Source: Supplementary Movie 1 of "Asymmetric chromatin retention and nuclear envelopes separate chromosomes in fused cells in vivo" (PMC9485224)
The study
In intact, explanted third-instar Drosophila larval brains, the authors use a 532 nm pulsed laser to make a small lesion at the interface between a neural stem cell (neuroblast, NB) and a neighbouring ganglion mother cell (GMC), so that the two fuse. They then follow the hybrid cell live by spinning-disc confocal microscopy. NBs are about twice the size of GMCs and cycle faster.

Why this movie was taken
It tests a fusion between cells at different cell cycle stages: a wild-type NB in early mitosis and a GMC in G1-S. The cells express the Fly-FUCCI reporter mRFP1.NLS.CycB.1-266, a nuclear-targeted cell cycle marker, and a membrane marker (green). The supplement calls the reporter cyan, but the non-green signal in the frame is magenta. An orange arrow marks the GMC nucleus. A title card precedes a single image panel. Clock h:mm:ss, 0:19:00 in the last frame; its starting value and the moment of fusion are not known here. The printed scale bar is 5 µm (the supplement says 4 µm).

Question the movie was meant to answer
What happens to the GMC nucleus after fusion with a mitotic NB, and how does it compare with neighbouring unfused GMCs?

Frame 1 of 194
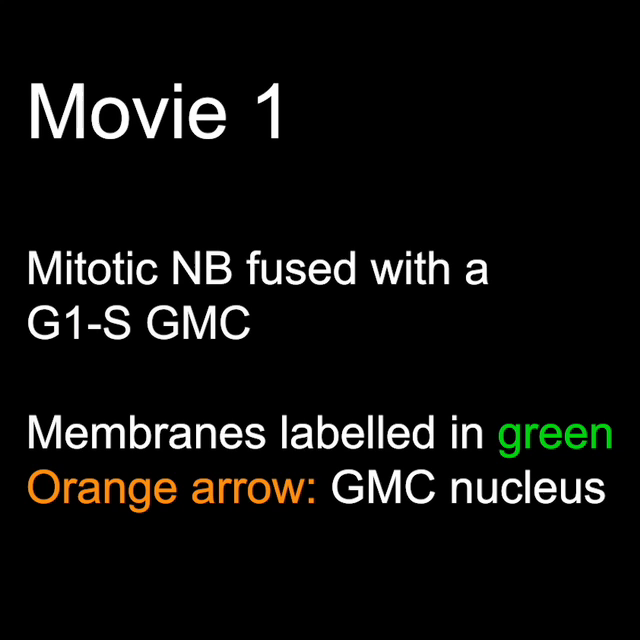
The system is a stem cell lineage in the larval fly brain. A neuroblast divides asymmetrically, renewing itself and budding off a smaller ganglion mother cell (GMC), which typically divides once more into neurons or glia. The daughters normally keep separate cytoplasms, so each runs its own cell cycle. Here the laser is used to breach the membranes between them, exposing a G1-S GMC nucleus to the cytoplasm of a neuroblast in early mitosis, presumably rich in active Cdk1-cyclin B. In classic fusions of cultured mammalian cells, mitotic cytoplasm forced interphase nuclei to condense their chromosomes and lose their envelopes; whether that happens here is the question.

The CycB.1-266 reporter builds up from S phase and is destroyed through the APC/C from late mitosis into G1. Its nuclear targeting also makes it a test of the envelope: an intact nucleus concentrates it, while a permeable one lets it spread. Loss from the GMC nucleus could therefore mean leakage or degradation, and gain could mean import from the shared cytoplasm. Unfused GMCs nearby provide the comparison.

The title card states only the pairing, a mitotic neuroblast with a G1-S GMC; no cells are visible yet, so the fusion and the state of either nucleus remain to be seen.

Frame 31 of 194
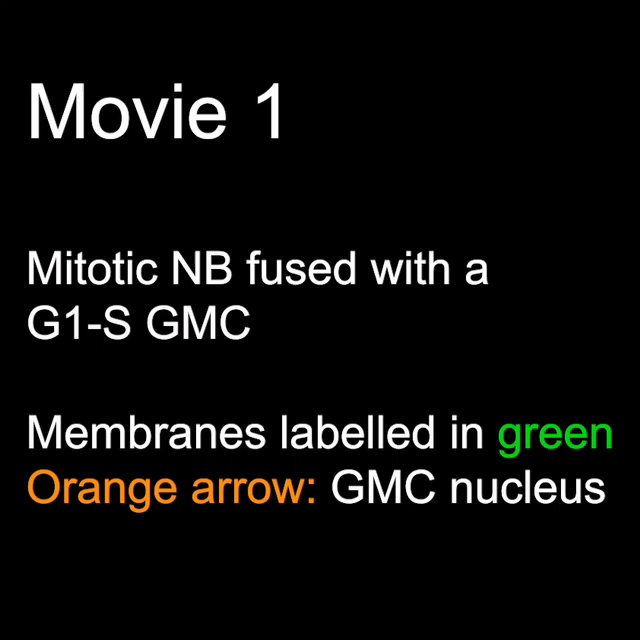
The neuroblast and GMC have not come into view yet: the title card is still up, so this interval holds no biological time and says nothing about the fusion, the GMC nucleus or its unfused neighbours.

The stated pairing does set up what to look for. A G1-S GMC should carry little CycB.1-266 reporter of its own, because APC/C activity keeps it low in G1 and it only begins to build up in S phase. The early mitotic neuroblast, by contrast, should be near its peak, since destruction waits until later in mitosis. If the two cytoplasms mix while the GMC envelope is still sealed and importing, the reporter could therefore accumulate in the GMC nucleus faster than that cell could make it. Brightening there would then first report import of neuroblast protein, and would not by itself show that the GMC had advanced its cycle.

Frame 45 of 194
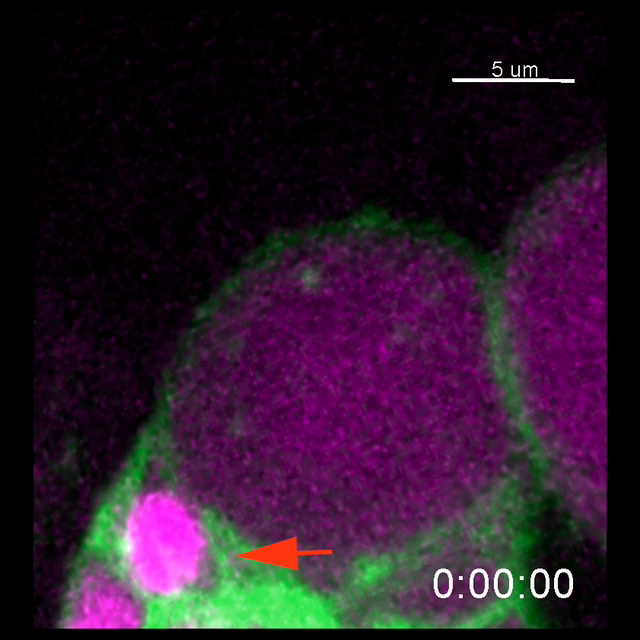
The neuroblast has apparently opened its nucleus for mitosis while the GMC nucleus is still sealed. The large, rounded neuroblast holds the CycB.1-266 reporter thinly through most of its volume, only slightly richer centrally, as expected once a nuclear envelope becomes permeable. The arrowed GMC nucleus against its basal side keeps the reporter concentrated inside a sharp oval edge, so its envelope still retains protein at clock zero.

The membrane marker is weak or absent where this nucleus faces the neuroblast but present on either side, which fits an opening made by fusion, though one optical plane cannot prove it. The nucleus is also brighter than the partly visible nucleus beside it, probably an unfused GMC's. My earlier expectation of little reporter in the GMC does not hold at this starting point: it may already have imported neuroblast protein, or made its own in S phase. Without a pre-fusion frame, these cannot be separated.

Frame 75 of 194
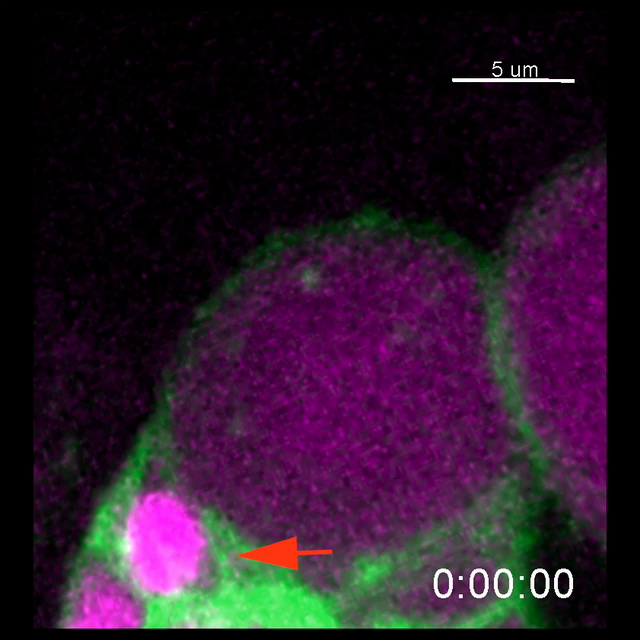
The neuroblast and GMC have not advanced: the clock still reads 0:00:00 and the reporter pattern is the same, so this is one held time point. The GMC nucleus keeping its sharp edge here is therefore not evidence that its envelope withstands mitotic cytoplasm over time.

The held view does show the starting contrast. The reporter is dilute across the large neuroblast but concentrated in the small GMC nucleus, so if the cytoplasms are joined, the GMC envelope is the main barrier still separating the two pools. If mitotic kinases from the neuroblast open that envelope, the reporter should spill out and the nuclear edge blur while the neuroblast's own signal persists. If APC/C-driven destruction comes first, both pools should instead fade, perhaps at different rates. The nucleus beside it, probably an unfused GMC's, should keep its signal in either case, unless it reaches its own mitosis.

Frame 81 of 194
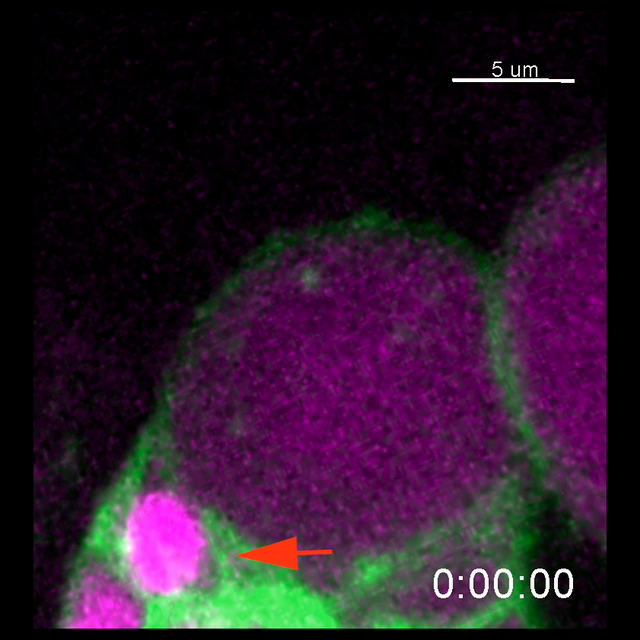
The neuroblast and GMC are still at clock zero: the reporter keeps the same distribution in both, so this is the same held time point and it adds no evidence about whether the GMC envelope resists mitotic cytoplasm.

One point in the held view bears on how later changes should be read. The neuroblast's reporter is slightly richer in its middle than at its cortex, without a sharp nuclear edge. In other work, fly neuroblasts in mitosis keep remnants of nuclear envelope and endoplasmic reticulum around the spindle region, which can slow mixing with the outer cytoplasm. That probably explains the gradient here, although the membrane marker does not resolve such a layer. If the GMC nucleus is opened in the same incomplete way, its reporter may leak out gradually and its edge soften before it disappears.

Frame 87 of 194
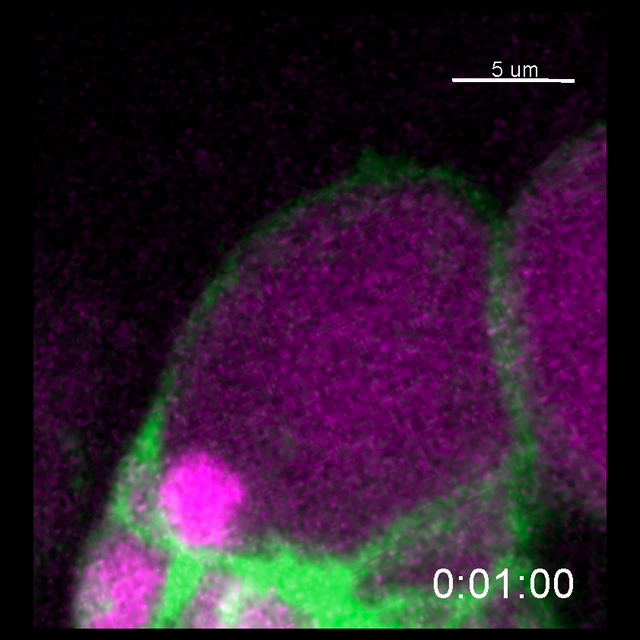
The GMC has apparently merged with the neuroblast, and its nucleus now faces the shared cytoplasm. Within one minute of clock time the membrane that flanked it on the neuroblast side is gone, the remaining boundary lies behind it on the basal side, and the nucleus goes from an oval of about 4.3 by 3.4 µm to a rounder 3.9 by 3.4 µm. This strengthens the case for fusion. The nucleus also shifts by about 2 µm, but the neuroblast's apical cortex shifts about as far in the same direction, so most of that is tissue or focal movement and does not measure the nucleus being drawn in.

A widening fusion opening would let the small cell's contents join the larger one, probably helped by cortical tension. The rounding would fit a nucleus released from its narrow cell.

The GMC nucleus still concentrates the CycB.1-266 reporter, so its envelope has not opened wholesale despite apparently facing mitotic cytoplasm. Its edge looks slightly more ragged, perhaps early remodelling, but no spill is visible. It remains brighter than the adjacent, probably unfused GMC nuclei, although saturated signal could hide modest gain or loss.

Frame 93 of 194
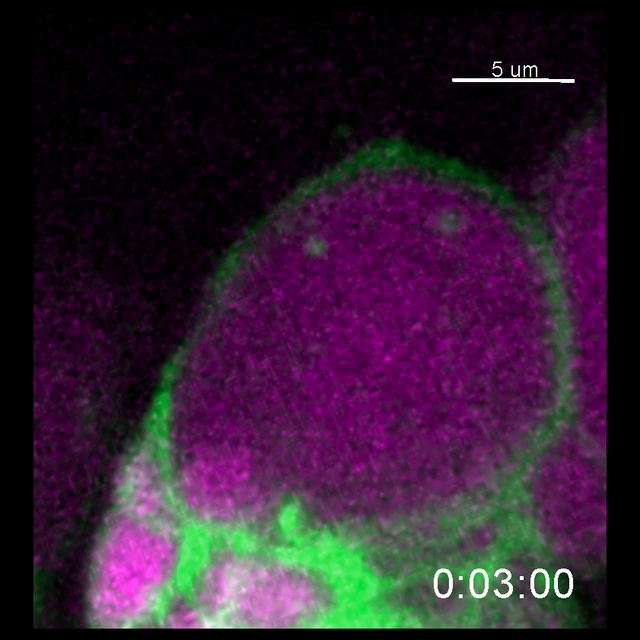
The GMC nuclear envelope is apparently becoming permeable in the shared mitotic cytoplasm. Over two minutes the nucleus loses most of its concentrated CycB.1-266 reporter: it dims and its edge softens by 0:02:00, and by 0:03:00 only a faint, diffuse patch remains. The neuroblast's own signal persists and the neighbouring, probably unfused GMC nuclei stay bright, which favours leakage over APC/C-driven destruction or bleaching. Released reporter would barely brighten a cell tens of times larger in volume. The focal plane may have shifted, so some of the dimming could be the nucleus leaving focus.

Neuroblast Cdk1-cyclin B probably drives this by phosphorylating pores and lamina, making the ragged edge noted earlier plausibly its first sign. Loss over minutes, with a lingering patch, suggests gradual opening; chromosome condensation cannot be judged without a DNA marker.

The hybrid cell also becomes rounder, with the fading nucleus inside its boundary, consistent with mitotic cortical tension. Two membrane-marked spots near the apical cortex are of uncertain identity, perhaps vesicles or spindle-pole membranes.

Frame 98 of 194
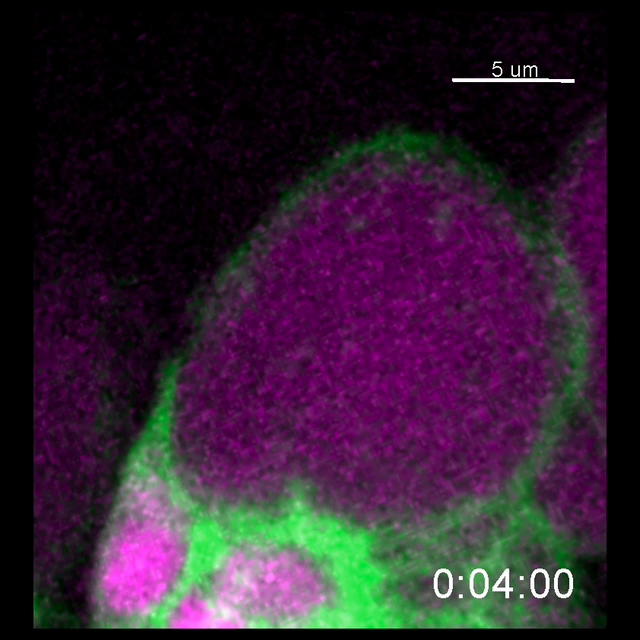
The GMC nucleus no longer holds a separate pool of reporter. The lingering patch seen at 0:03:00 is gone by 0:04:00, and its former site matches the surrounding shared cytoplasm. About two minutes after dimming began, the envelope has therefore probably become open enough for CycB.1-266 to equalise with the hybrid cell. The reporter still fills that cell, so wholesale APC/C destruction has not begun and the cell is probably still before anaphase. The neighbouring, probably unfused GMC nuclei stay bright, which argues that exposure to mitotic cytoplasm, rather than bleaching or a tissue-wide change, drives the loss.

A membrane stub projecting into the hybrid cell from its basal side also shrinks toward the boundary. It may be a remnant of the old neuroblast-GMC partition being pulled back. The two apical spots blur as well, so a focal shift probably contributes, and the GMC chromatin could lie out of plane. Reporter loss shows permeability, not chromosome condensation or complete envelope disassembly.

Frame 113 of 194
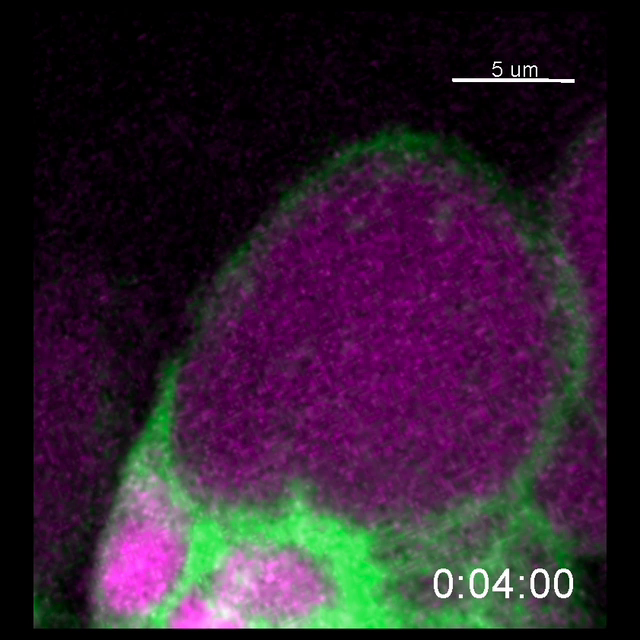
The hybrid cell has not advanced: the clock stays at 0:04:00 and the reporter and membrane patterns are the same, so this is one held time point. The continued absence of a distinct GMC nucleus here therefore does not show that its envelope stays open.

The held view does show that the neighbouring, probably unfused GMC nuclei differ from one another. One concentrates CycB.1-266 strongly and another more weakly, probably because they are at different cell cycle stages or cut at different depths. Both still stand out from their surroundings, whereas the hybrid cell has no comparable nuclear pool in this plane.

What comes next should be informative. If the hybrid cell enters anaphase, APC/C should lower the reporter throughout the shared cytoplasm. When envelopes re-form, new nuclei may be hard to see until the reporter builds up again, so low signal then would not mean that the GMC chromatin is lost.

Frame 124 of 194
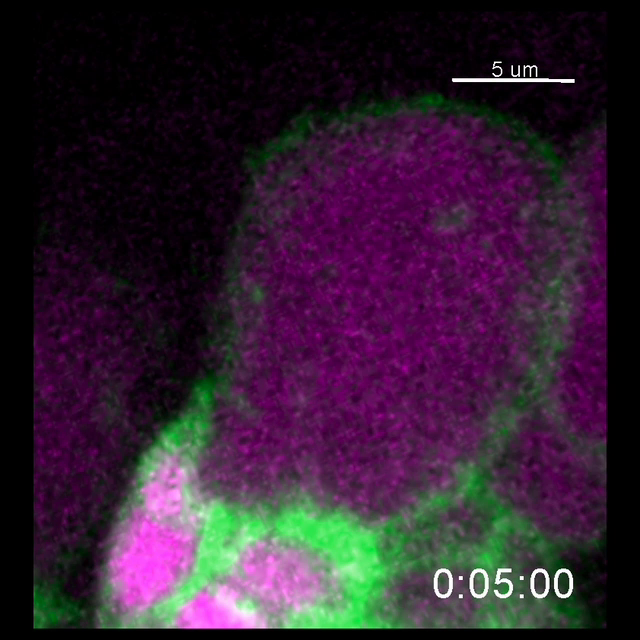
The hybrid cell is changing from round to elongated along its apical-basal axis. In one minute its mid-width shrinks by roughly 3 µm while its apical cortex moves outward about 1 µm, so the sides now run nearly straight. Fly neuroblasts elongate this way around anaphase onset, when spindle elongation and redistribution of cortical myosin reshape the cell, so the hybrid may be approaching or starting anaphase. No cleavage furrow is visible, however, and the neighbouring GMCs also shift, so tissue movement or a different optical plane could account for part of the change.

The CycB.1-266 reporter still fills the hybrid at a similar level, so any APC/C-driven destruction has not yet lowered it visibly. No separate GMC nucleus reappears despite the changed view, which modestly supports an opened envelope over a nucleus merely out of focus. The probably unfused GMC nuclei keep their reporter. A ring-like membrane structure is again distinct near the apical cortex, possibly a vesicle or spindle-pole membrane.

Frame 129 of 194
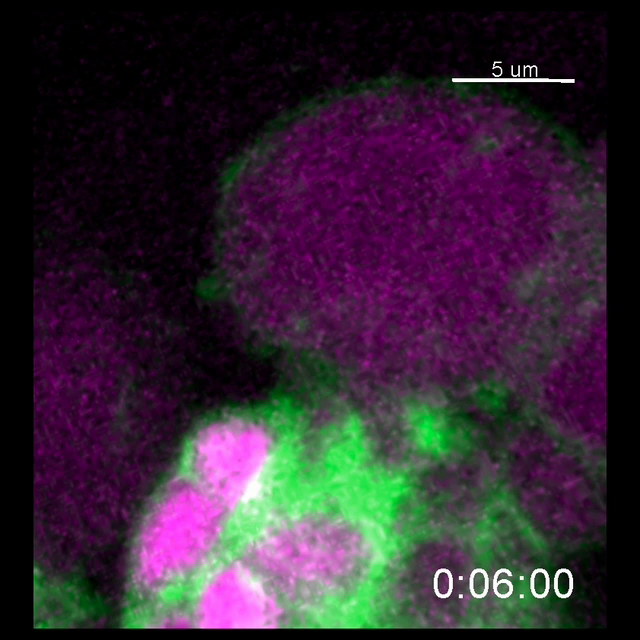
The hybrid cell has probably begun asymmetric cytokinesis. In one minute its straight-sided shape gives way to a broad, rounded apical part that tapers sharply into a narrow basal region next to the GMC cluster, with a clear notch on one flank. Fly neuroblasts place their furrow basally in this way: in other work myosin leaves the apical cortex first, letting it expand, while the contractile ring gathers below the cell's middle (PMC5680339). The membrane patches at the narrowed base could include furrow membrane or a forming daughter, but no separate daughter can be resolved. The GMCs also shift by 1-3 µm, and one nucleus looks larger and brighter, so a new optical plane or tissue movement could exaggerate the narrowing.

The CycB.1-266 reporter still fills the hybrid, but at roughly four-fifths of its level at 0:04:00. That fall, arriving as the cell elongates and furrows, would fit the start of APC/C-driven destruction, although the changed plane could account for some of it. No GMC nucleus reappears inside the hybrid, while the probably unfused GMCs keep concentrated nuclear reporter.

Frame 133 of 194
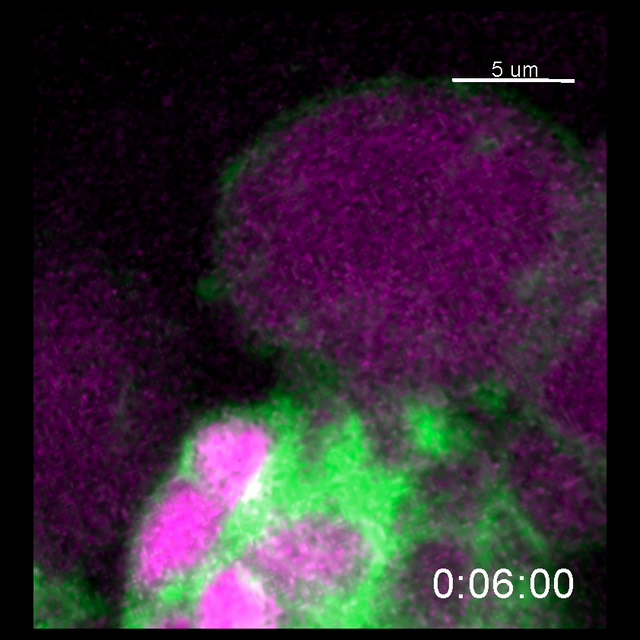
The hybrid cell shows no new step: the clock stays at 0:06:00 and both markers keep the same pattern, so this is one held time point. The apparent basal furrow has neither closed nor relaxed, and the absence of a GMC nucleus here is no further evidence of its fate.

The held view does let the furrow be judged more carefully. The notch is sharp and membrane-marked on one flank; on the other there is only a reporter-poor gap below the apical part, which may be the matching side of the furrow or a space between neighbours. No daughter is outlined yet, so cytokinesis remains probable and not proven. A true furrow should close within a few minutes and leave a small basal daughter, whereas a tilt or focal shift could reverse.

Higher on that second flank, a zone poorer in reporter and richer in membrane marker borders the reporter-filled interior. It may be organelle-rich peripheral cytoplasm or an overlapping neighbour, and this plane cannot distinguish them.

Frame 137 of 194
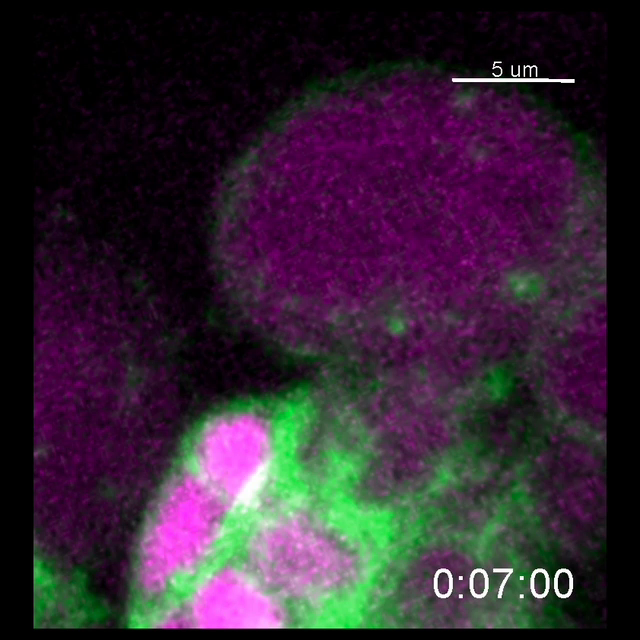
The hybrid cell continues what is probably an asymmetric division. In one minute the notch on its flank sharpens into a thin, membrane-marked edge cutting inward, while the apical part stays broad and rounded. Below it, a lobe about 4 µm wide carries reporter at a level similar to the hybrid's and pushes into the membrane-rich GMC cluster. The reporter already dips at the waist between the two, yet they appear continuous through a wide neck, as a budding basal daughter would be before the contractile ring closes. A reporter-poor gap also indents the opposite side less distinctly, and a focal shift could have exposed a neighbour instead.

The CycB.1-266 reporter stays in both parts, a little below its level before elongation, so its destruction is at most partial. It is somewhat richer in a broad central zone than near the cortex, without a nuclear edge, perhaps because organelles crowd the periphery. No GMC nucleus re-forms in this plane, while the probably unfused GMC nuclei still concentrate reporter.

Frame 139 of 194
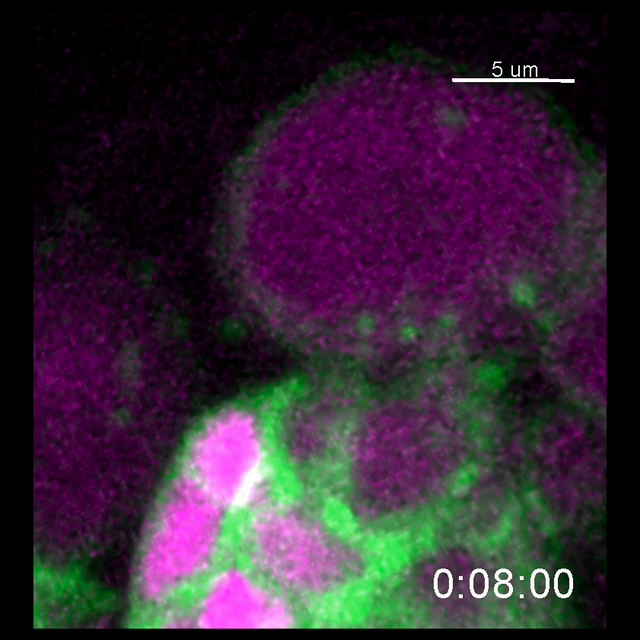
The hybrid cell is probably finishing an asymmetric division, pinching off a small basal daughter from a large apical neuroblast-like cell. The wide neck at 0:07:00 is largely replaced within one minute by a reporter-poor, membrane-marked band, and the lobe below becomes a rounded compartment about 4 µm across. It lies next to the GMC cluster, roughly where the hybrid's basal end lay at 0:05:00. The apical cell rounds up along its basal side as well. Elongation, furrow and closure within about three minutes are what an actomyosin ring does in an unfused fly neuroblast, and this weakens the tilt explanation, although a dim compartment newly visible beside the daughter suggests some change of plane. Full abscission cannot be judged.

The CycB.1-266 reporter persists in both products and is about a third higher in the small one. That could mean its nucleus has begun to import, but scattered light from the very bright GMCs beside it could add signal. Membrane-marked puncta gather near the apical cell's basal side, perhaps vesicles supplying the furrow. No GMC nucleus is distinct in either product, and which one inherits its chromatin is unknown; the probably unfused GMCs keep bright nuclei.

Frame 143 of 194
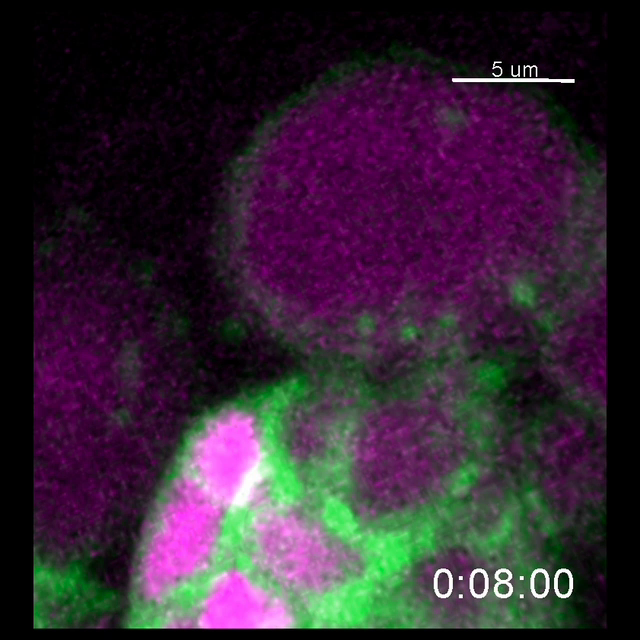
The hybrid cell and its probable basal daughter show no new step: the clock stays at 0:08:00 and both markers keep the same pattern, so this is one held time point. The lasting gap between the two cells is therefore no further evidence of abscission, and the steady reporter says nothing about whether APC/C-driven destruction has begun.

The held view does show a strong size asymmetry, with an apical cell about 14 µm wide above a compartment of 4-5 µm. If that compartment is the new daughter, the neuroblast's polarity and spindle-positioning machinery probably kept working after GMC cytoplasm and chromatin were added. The alternative is an older GMC in G1, whose reporter would also be low. Later frames could help separate these: a new daughter's reporter should fall along with the apical cell's as both exit mitosis, whereas an older GMC's should follow its own course.

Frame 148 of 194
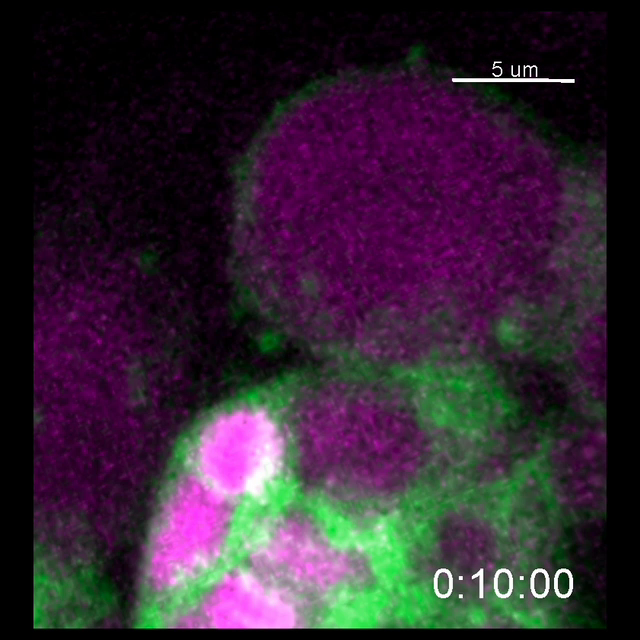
The hybrid cell's division products remain separate, which supports a completed furrow. At 0:09:00 the apical cell tapers toward the GMC cluster, but a reporter-poor band still divides it from the compartment below; by 0:10:00 its base has rounded and the band carries more membrane marker. This could be furrow membrane settling after ring closure.

The basal compartment shifts toward the brightest GMC and becomes a single oval about 5 by 4 µm, as the partition beside it disappears. This is more likely tilt or overlap than another fusion, so its identity as the new daughter is probable, not certain.

The CycB.1-266 reporter in the apical cell is about a fifth below its level before elongation and now hardly falls further. Partial APC/C-driven destruction, or a changed plane, could explain the fall; the rest may be reporter that escaped destruction. At 0:10:00 a faint, compact enrichment about 5 µm across begins to stand out in the apical cell, possibly the first import into a re-forming nucleus. The probably unfused neighbours keep bright nuclei, so bleaching is unlikely to cause the fall.

